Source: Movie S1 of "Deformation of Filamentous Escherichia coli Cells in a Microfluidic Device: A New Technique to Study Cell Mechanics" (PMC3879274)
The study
The author grows Escherichia coli as filaments in a PDMS device in which narrow dead-end growth channels (about 25 µm long, 1.2 to 1.6 µm wide) open into a large main channel. Fluid infused through the main channel exerts hydrodynamic force on any part of a cell lying there, and cell shape is followed under growing and non-growing conditions. Division is blocked by IPTG-induced SulA.

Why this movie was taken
It is a control for the flow field. Fluorescent beads (red) were infused while cells (green; the strain constitutively expresses YFP) occupied the device. The red channel records bead trajectories during each exposure. The growth channels appear in grey, with the main channel above them. Experiments were done at 30°C with a 100x objective. Scale bar 20 µm. Frames are minutes apart, but the exact interval, exposure, bead size and infusion rate are missing from the available text. The caption does not say whether the cells are in growth medium or growth-arresting buffer.

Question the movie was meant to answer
Does the presence of cells affect bead trajectories in the main channel, and if so, where?

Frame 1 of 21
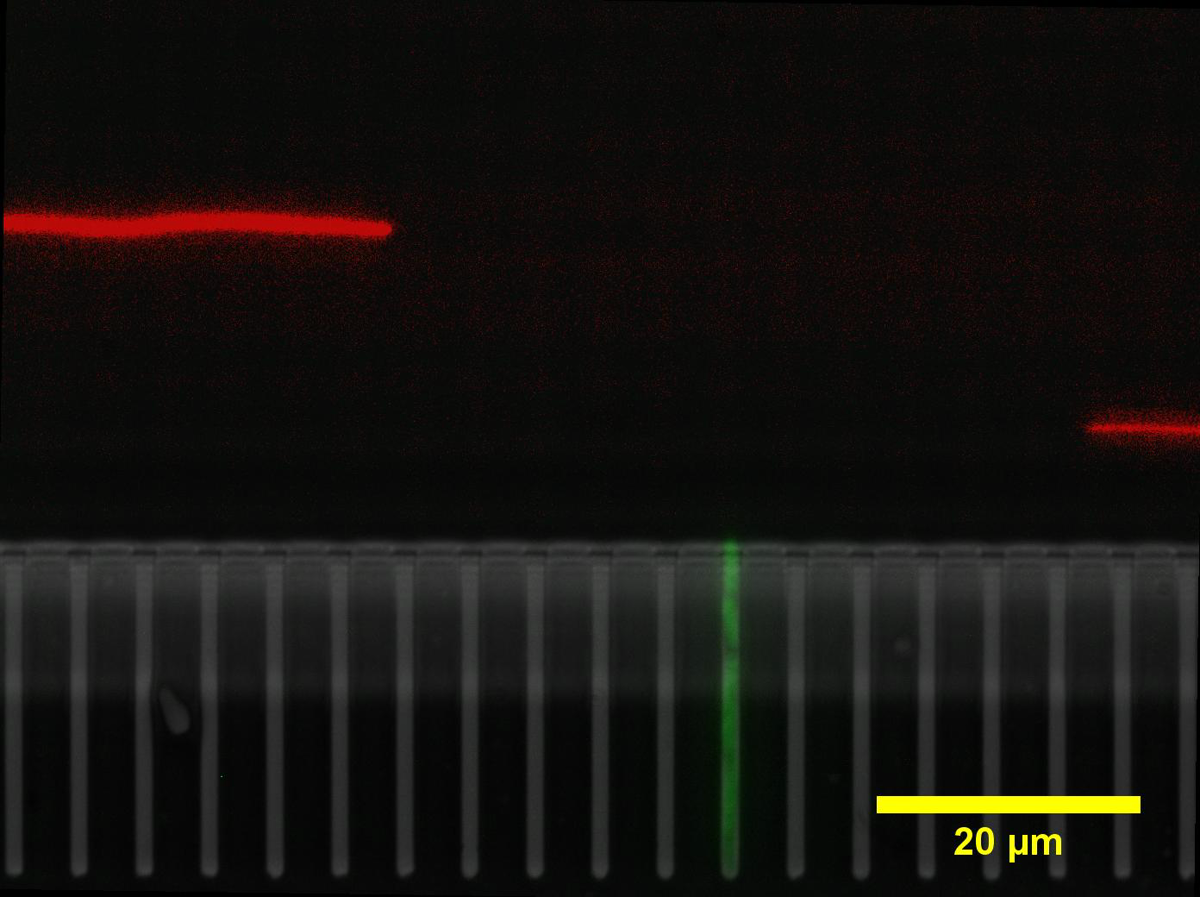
The system is an E. coli filament anchored in a dead-end channel, where it can extend only through the open mouth into flowing fluid. SulA binds FtsZ and stops the division ring assembling, so a growing cell keeps inserting envelope along its side walls and elongates without dividing. The channel walls shield and hold the enclosed part. Any length pushed into the main channel becomes a cantilever that drag can bend, loading the peptidoglycan wall. At this scale viscosity dominates, so a protruding cell should deflect streamlines mainly close to itself; the beads test that.

At this moment the system is near its undisturbed baseline. Constitutive YFP fills one growth channel along its roughly 25 µm length and ends at the mouth, so almost no cell surface is exposed to flow; the neighbouring channels appear empty. A dimmer stretch in the outer part of the YFP signal could be a boundary between two cells or uneven cytoplasm, so I would not yet call this a single filament.

Two beads travelled nearly parallel to the wall, about 9 and 24 µm from the mouths. The farther track undulates slightly, but well away from the cell, so the cell is an unlikely cause. Neither track passes over the occupied mouth, so the cell's influence remains untested.

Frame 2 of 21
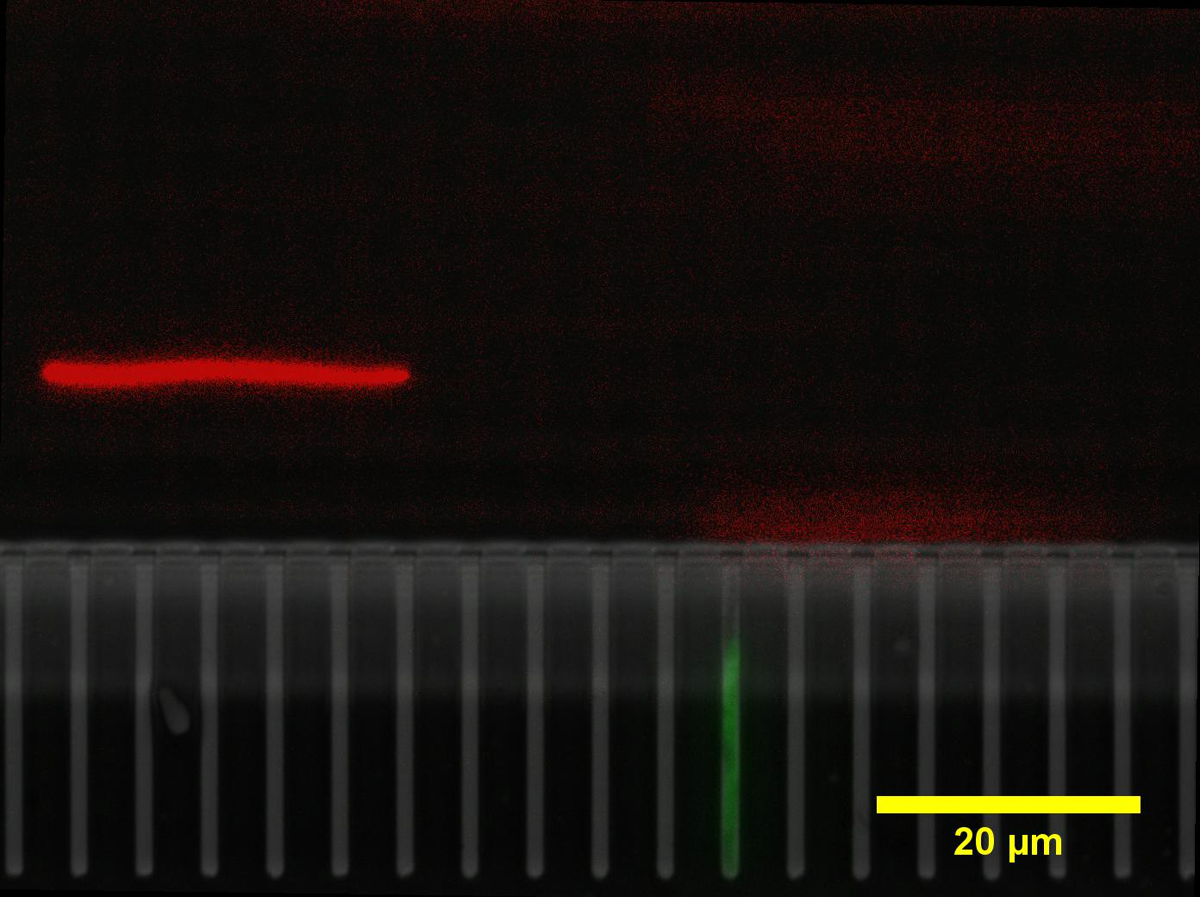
The outermost bacterial material no longer contributes YFP: the labelled length has fallen from about 25 to 18 µm, leaving the cell ending about 7 µm inside the channel. Its new end lies near the dimmer stretch noted earlier, which favours two cells over one continuous filament. The outer cell was probably expelled or pulled into the flow, while the deeper one stayed sheltered. Lysis of the outer cell would also release its YFP, and neither departure nor lysis was caught. Shrinkage of a single filament by a third is unlikely, because a turgid peptidoglycan wall would not shorten that much.

With the remaining cell recessed, nothing labelled protrudes to bend or obstruct flow. A bead about 13 µm from the wall followed the same slight undulation as the earlier one, beside empty channels, pointing to the device or recording rather than cells. Another bead, probably out of focus, left a diffuse near-wall streak by the occupied mouth, too blurred to test for local deflection.

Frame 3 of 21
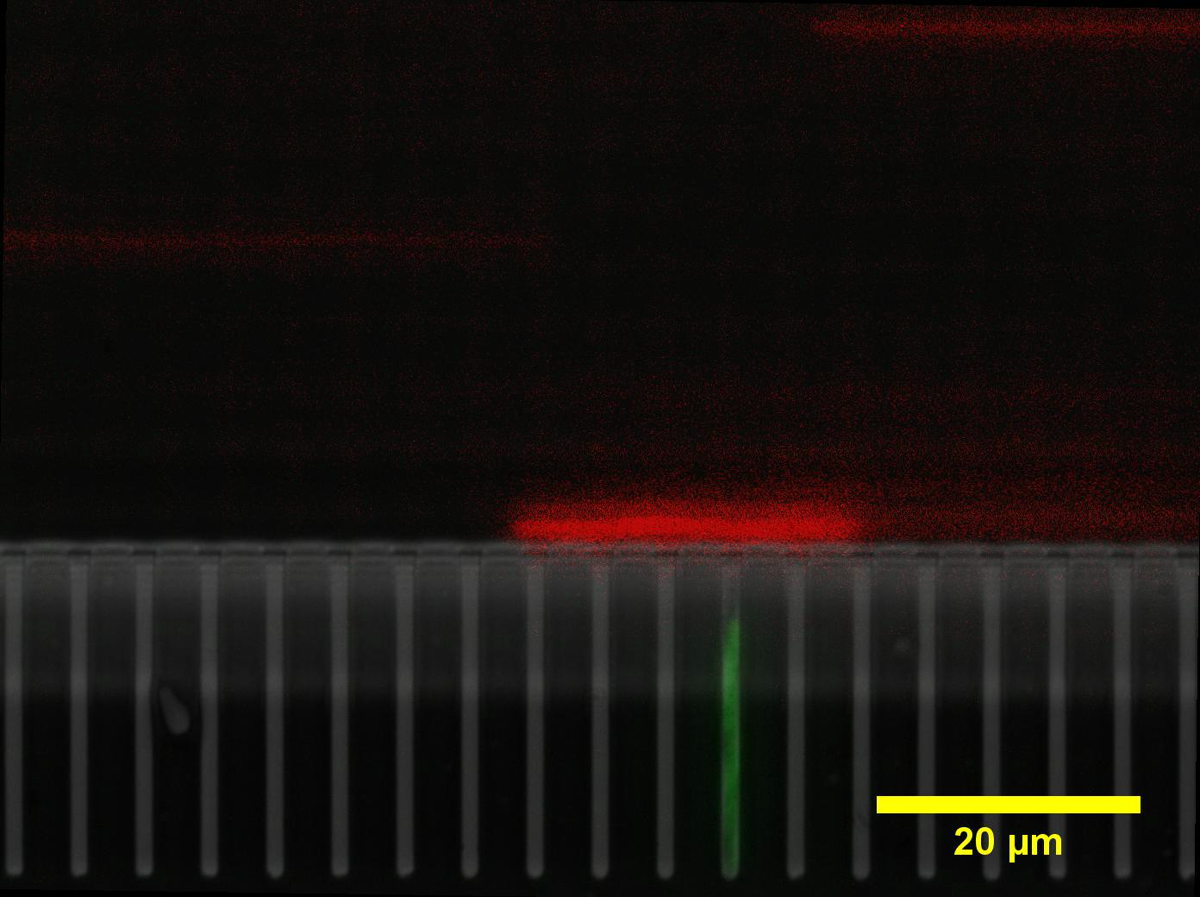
The remaining cell appears to be growing. Its YFP-filled body still reaches the closed end of the channel but has lengthened from about 18 to 19.5 µm, moving the free end to within roughly 5 µm of the mouth. Because the inner end has not moved, sliding outward is unlikely. Insertion of new side-wall envelope under turgor, without division, probably pushes the open end forward. An increase of 7 to 8% in minutes fits E. coli growth at 30°C and suggests medium rather than arresting buffer, although one interval cannot exclude osmotic swelling. Retained YFP also indicates that this cell survived whatever removed the outer material.

The cell is still sheltered, with no labelled part exposed to drag. A bead about 1.5 µm from the wall crossed the occupied mouth and several empty ones on a nearly straight path of about 28 µm, with no visible kink at the cell. This gives a near-wall baseline: a recessed cell does not detectably disturb the flow there. The effect of a protruding cell remains untested.

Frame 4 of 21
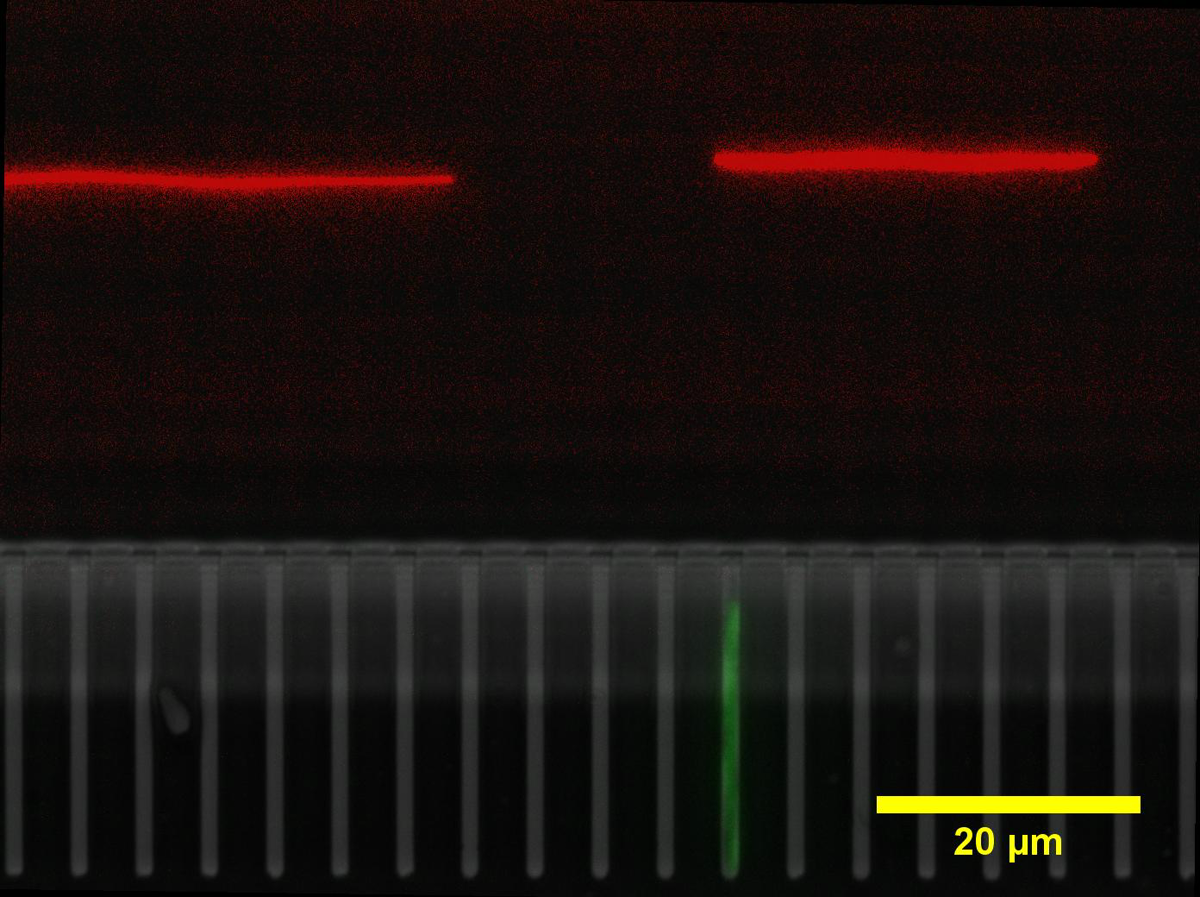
The cell continues to elongate within its channel, probably by adding envelope along its side walls under turgor. Its inner end remains at the closed base while the free end has advanced by about another 1 µm, giving a YFP-filled length near 20.5 µm and leaving roughly 4 µm to the mouth. This second forward step strengthens the case for growth in nutrient medium over a single osmotic swelling. The step is slightly smaller than the last, but the difference is within measurement error and does not show slowing. No division gap is visible in the YFP, consistent with SulA blocking FtsZ assembly.

The cell remains shielded from drag. Two beads passed about 28 and 30 µm from the mouths, their tracks lying on opposite sides of the occupied channel, one of them reaching level with it. Both tracks undulate slightly, so the waviness again does not depend on the cell. These beads map the distant flow; they do not test the cell's local effect.

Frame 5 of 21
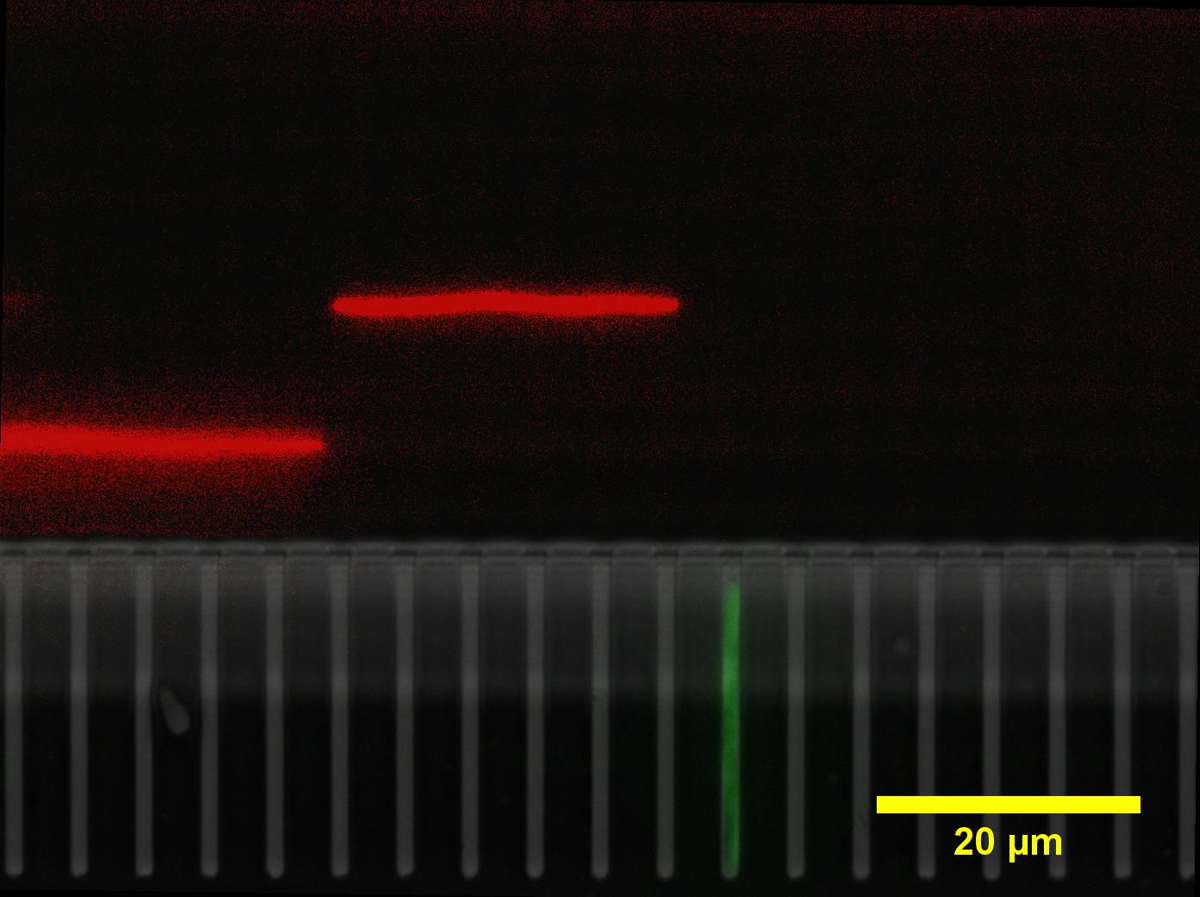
The cell keeps elongating without dividing. Its free end has advanced about another 1.4 µm while the inner end stays at the closed base, making the YFP-filled body nearly 22 µm long and leaving just under 3 µm to the mouth. Across three intervals it has gained about 20%, or 6 to 7% per interval. This sustained gain fits side-wall synthesis in growth medium better than a single osmotic swelling, and the smaller previous step was probably measurement scatter. YFP remains continuous, with no division gap. If this rate holds, the tip should reach the flow in about two more frames.

For now the cell stays sheltered. One bead passed about 8 µm from the wall beside empty channels, and another about 18 µm away, the near end of its track lying some 4 µm from the occupied channel along the flow axis. Both run nearly parallel to the wall, adding cell-free baseline but no test of the cell's effect.

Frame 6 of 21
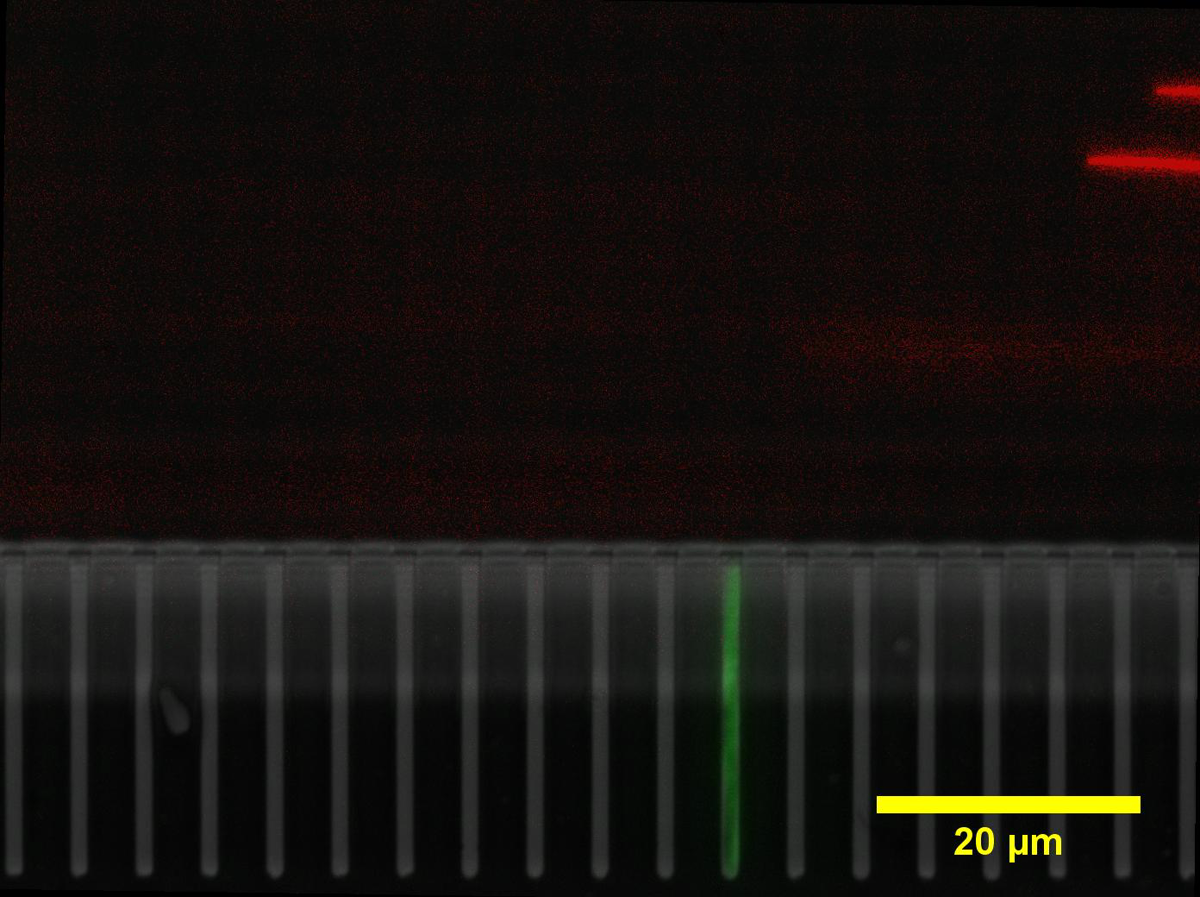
The cell keeps elongating at a steady pace and has nearly filled its channel. Its free end has advanced about another 1.4 µm while the other end remains at the closed base, so the YFP-filled body is now about 23.5 µm long, with only 1 to 1.5 µm left before the mouth. That is again roughly 6% per interval, and about 30% over four intervals, which makes osmotic swelling an unlikely explanation. The steady rate suggests that turgor and side-wall synthesis carry on normally under the SulA division block, and that nutrients reach the cell even in a dead-end channel, probably by diffusion from the mouth. At this pace, the tip should enter the flow in about one more frame.

No bead tests the cell yet. Two passed about 30 and 35 µm from the mouths, well to one side of the occupied channel along the flow axis. A third, probably out of focus, left a diffuse track about 15 µm from the wall beside empty channels.

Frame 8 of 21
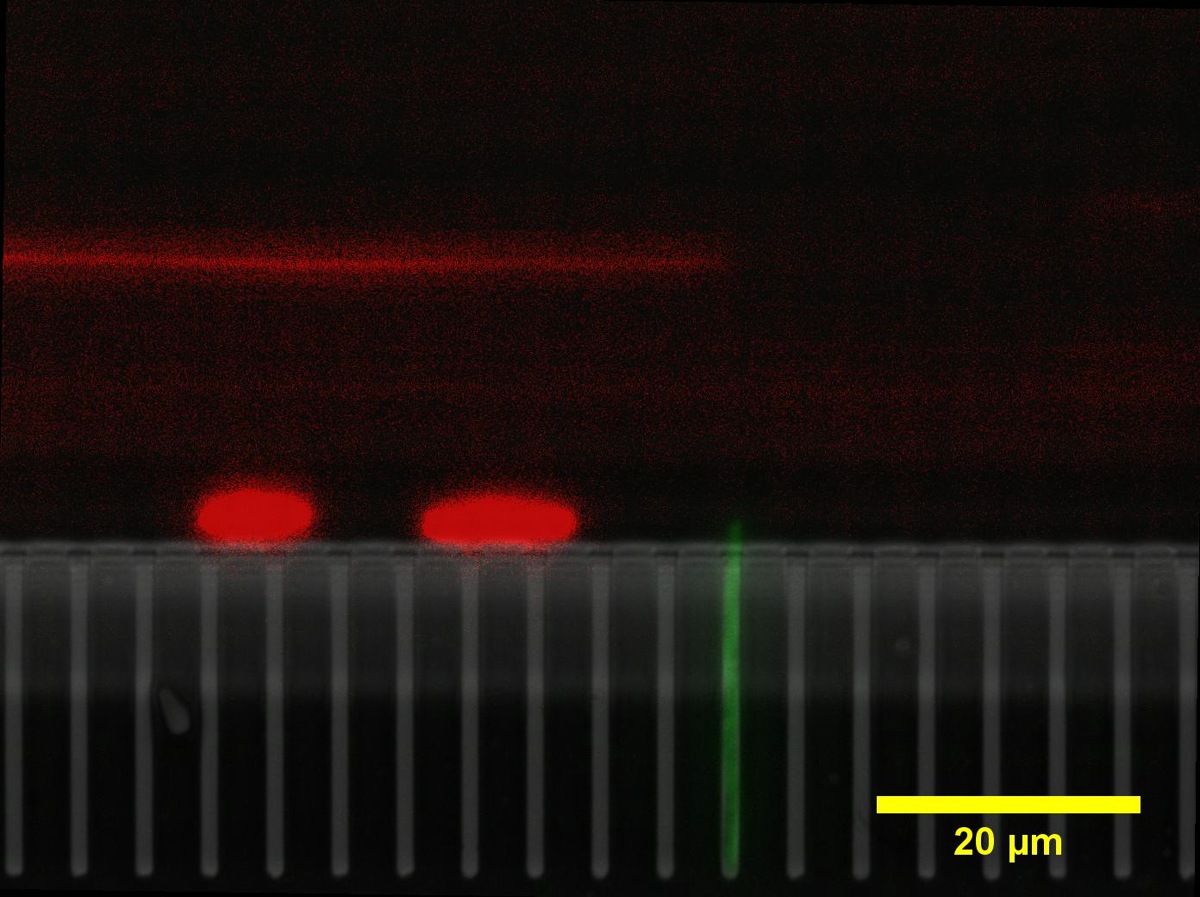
The filament has now grown out of its shelter and into the main channel. Its free end reached the mouth in the intervening frame, then extended about 2 µm beyond it, while the inner end stayed at the closed base. Labelled length rose from about 23.5 to 26.5 µm, still about 6% per interval, so side-wall growth continues as the tip meets the flow. The exposed stub shows no clear bend: its slight lean matches the outer part of the cell already seen inside the channel. Drag should act on it, but so short a lever near a no-slip wall experiences little bending moment.

Two beads left short tracks, about 10 and 12 µm long, roughly 2 µm from the wall. They were probably in slow fluid near a channel surface, where longer dwell also brightens their tracks. The nearer track lay at least 11 µm from the cell throughout, so the stub is an unlikely cause. A third, about 22 µm out, undulated slightly as before. The protruding tip's local effect remains untested.

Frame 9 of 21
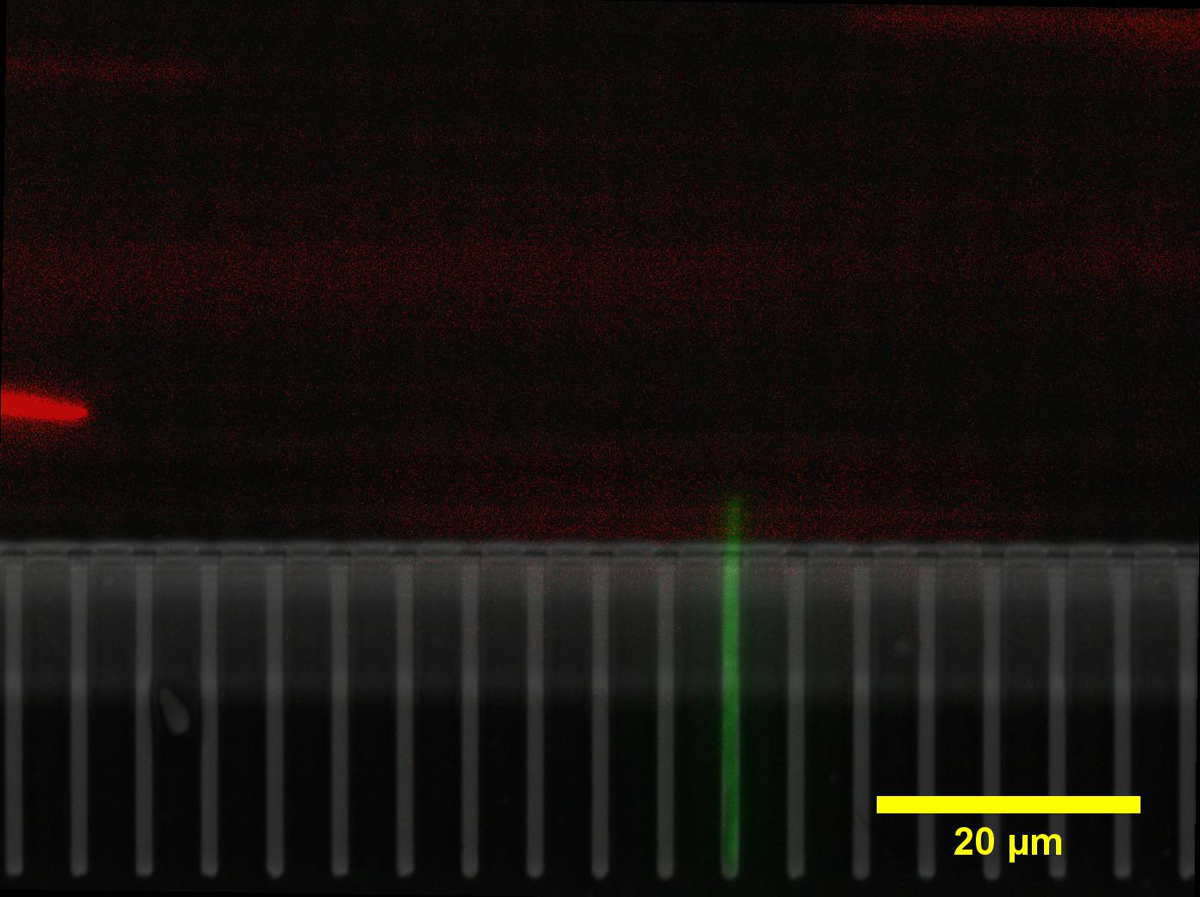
The filament keeps growing and is putting more of its length into the flow. Its tip now stands about 3.5 µm beyond the mouth, up from about 2 µm, while the inner end remains at the closed base, so the YFP-filled body is about 28 µm long. A gain of 6 to 7% matches earlier intervals, so early exposure to drag has not measurably slowed envelope synthesis.

The exposed part remains nearly straight, so wall stiffness still dominates over the bending load on this short lever. Its YFP looks dimmer and softer than the enclosed part, probably because it tilts out of focus or wavers during the exposure; lost cytoplasm is unlikely while growth continues.

A very diffuse near-wall bead signal spans the protruding tip, but is too defocused to reveal deflection. A sharper track about 10 µm from the wall slants slightly wallward, yet lies nearly 50 µm from the cell, so the cell is an unlikely cause. The local effect remains unresolved.

